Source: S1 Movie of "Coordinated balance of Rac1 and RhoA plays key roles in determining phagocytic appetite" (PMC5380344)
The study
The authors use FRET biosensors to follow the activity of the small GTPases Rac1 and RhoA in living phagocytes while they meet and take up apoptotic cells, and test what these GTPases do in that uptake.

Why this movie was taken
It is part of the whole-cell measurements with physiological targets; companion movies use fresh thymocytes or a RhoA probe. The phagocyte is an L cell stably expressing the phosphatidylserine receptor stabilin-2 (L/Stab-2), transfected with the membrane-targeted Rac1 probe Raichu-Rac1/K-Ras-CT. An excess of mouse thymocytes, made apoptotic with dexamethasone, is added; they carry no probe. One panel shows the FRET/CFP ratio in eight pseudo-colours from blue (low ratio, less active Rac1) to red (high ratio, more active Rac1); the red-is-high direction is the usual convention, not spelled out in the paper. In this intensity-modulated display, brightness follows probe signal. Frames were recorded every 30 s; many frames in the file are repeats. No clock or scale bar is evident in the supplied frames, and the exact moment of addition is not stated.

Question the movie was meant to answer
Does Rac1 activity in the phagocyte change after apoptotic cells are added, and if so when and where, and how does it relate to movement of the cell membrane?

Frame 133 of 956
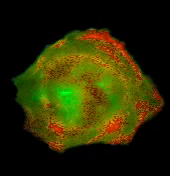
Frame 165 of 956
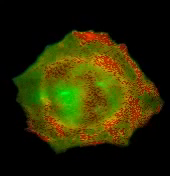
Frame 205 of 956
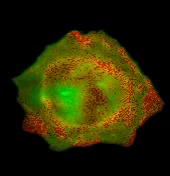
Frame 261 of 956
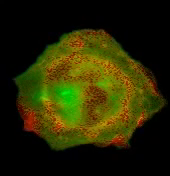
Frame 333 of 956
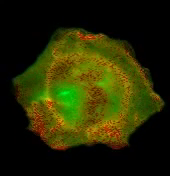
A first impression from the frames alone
The lasting ring around the cell body may be built from Rac1-active strands that moved in from the edge. Seen: inner active strands leave the rim (109-164). A broad, high-ratio band then surrounds much of the cell body (191-218). It loses ratio (261-381) while narrowing into a thin, probe-rich, moderate-ratio ring (409-479) that persists. The notes record the ring but not this order. Established: in other spreading cells, ruffles and lamellipodial actin flow rearward and can condense into transverse arcs bearing myosin II. Inference: a wave of Rac1 activity may deposit membrane and actin that matures into a low-Rac1 contractile boundary, possibly through a handover to RhoA.

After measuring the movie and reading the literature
Inward-moving strands join a ring already partly there
In one scavenging cell, bands of Rac1-active membrane slide from the edge towards the cell body at roughly 1-2 micrometres per minute and merge with a ring there, but parts of that ring (8 of 18 sectors, four of them weak) are visible before any band arrives, and rings are present from the first frame in three companion RhoA-probe cells.

The decisive tests of cause (volume dye or z-stack, actin and myosin imaging, inhibitors, both probes in one cell) cannot be run on this colour movie. What follows is about order in one cell.

A phagocyte lying flat has a thick body surrounded by a thin skirt, and a membrane probe tends to look bright where membrane slopes or folds between them. Is the ring at this border assembled from Rac1-active strands that come in from the edge?

The strands are real. Radial kymographs show smooth tracks leaving the rim, the first at about 1-2 minutes, meeting the ring at about 8-13 minutes. Five of six measured tracks are well followed, at about 0.8-2 um/min. That lies within published lamellar flow, 0.05-2.5 um/min, and is slower than circular dorsal ruffles, up to about 8 um/min. In the 8 strand sectors the ring's ratio index falls from 0.64 to 0.53 between 12 and 30 minutes while its brightness ridge persists. This part of the reader's account holds.

The order does not hold all round. In 8 of 18 sectors a ridge is visible at half a minute, four clearly and four weakly. In 4 sectors where no strand arrives, the ridge moves in and sharpens (contrast 0.16 to 0.39) and its ratio does not fall after 12 minutes. The ratio delivered does not predict ring strength (Spearman -0.18, 18 non-independent sectors, a weak test). Ring area is steady from 12 to 30 minutes.

Other cells: 3 of 3 RhoA-probe cells opened show a ring at frame 1, one with fresh thymocytes. The 2 other Rac1-probe cells show no complete ring, though S5 ruffles repeatedly. So the strand-then-ring sequence is seen in 1 of 3 Rac1-probe cells.

Against my reading: the ring is not closed at the start; 10 of 18 sectors lack a firm early ridge, and strands run into the ring in most of these; the early-visible sectors sharpen between 5 and 12 minutes (0.14 to 0.30), just as strands arrive elsewhere; and the supporting cells carry a different probe. Local contribution by the strands stays possible.

Best reading: the ring is at least partly the outline of the cell body, there before the strands, and Rac1-active ruffles riding rearward flow stop at it. Membrane deposition, contraction and handover to RhoA are untested.

The source shows the ring in Fig 2A without comment and describes Rac1 waves at the edge. Nearest opened paper is PMC2535565; what remains new is one Rac1-probe example of a known kind of flow.

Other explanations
1. Strands build the ring, on the strand-bearing side: about 20%; whole ring: under 5%. For: continuous tracks, then falling ratio with a persisting ridge; sharpening coincides with arrival. Against: 8 of 18 sectors have a ridge first, no fall of ratio in the 4 no-strand sectors, no dose relation (a weak test), rings at frame 1 in 3 other cells.

2. Handover from Rac1 to RhoA or contraction: cannot be tested; the probes are in different cells. Ring area is flat from 12 to 30 min, which does not favour simple contraction, though the shape shifts. RhoA-probe rings also reflect probe amount and are not evidence of handover.

3. Stalled circular dorsal ruffle: about 7%. For: such ruffles stall or reverse at nucleus or edge and can last tens of minutes. Against: they open from a point and move at up to about 0.13 um/s (about 8 um/min); this ring lasts over 45 min.

4. Display artefact: about 3% for the whole effect. The red speckle is eight-colour quantisation and codec noise and first-frame ratios are low everywhere, but tracks are smooth over many stills and seen in V as well as hue.

5. Focus or stage drift: under 3%. Bright interior features stay put while the ring slides. The remainder is unassigned.

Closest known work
Nearest opened: PMC2535565, rearward actin flow in spreading cells, lamellum 0.05-2.5 um/min, and it cites that transverse arcs form by an Arp2/3-dependent mechanism typical of the lamellipodium. Same: inward speed, lamellipodium-born material joining inner structures. Differs: actin and adhesions, lamellipodium/lamellum border, no Rac1 ratio, no apoptotic cells. What is left as new: only a Rac1-probe example, in one cell, of strands reaching the body border and losing ratio while the ridge stays.

PMC4289068 (opened): circular dorsal ruffles that stall or reverse at nucleus or cell edge. Differs: faster, expand from points, no Rac1 probe.

PMC5481797 (opened): the same waves modelled as fronts; same differences.

PMC10297213, PMC8042924 (not opened; abstract openings): Rac1 timing in ruffling, Rac1-driven ruffles; no body-border ring in what was shown.

PMC8553091 (not opened): model giving actin arcs from lamellipodial flow.

PMC5380344 (source, opened): waves of Rac1 at the edge; no ring history in the passages read.

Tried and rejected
Automatic ridge following from 26 min jumped to the rim and strands in many sectors; its numbers are not used. Counting any inner peak per sector gave 16-18 of 18 in every movie, including those with no visible ring, so it does not discriminate and was dropped. The closed-path fit found the true ring in S1 (30 and 55 min), S4 and S6, but failed in early S1 and parts of S3 and drew false rings in S2 and S5; so presence of rings in other movies rests on the images, not on a score. Its failure in early S1 also means there is no closed ring at the start, only parts. Early ring positions were read from kymographs and refined within 3 px, a partly manual step. Stalled dorsal ruffle, display artefact and drift were judged unlikely.

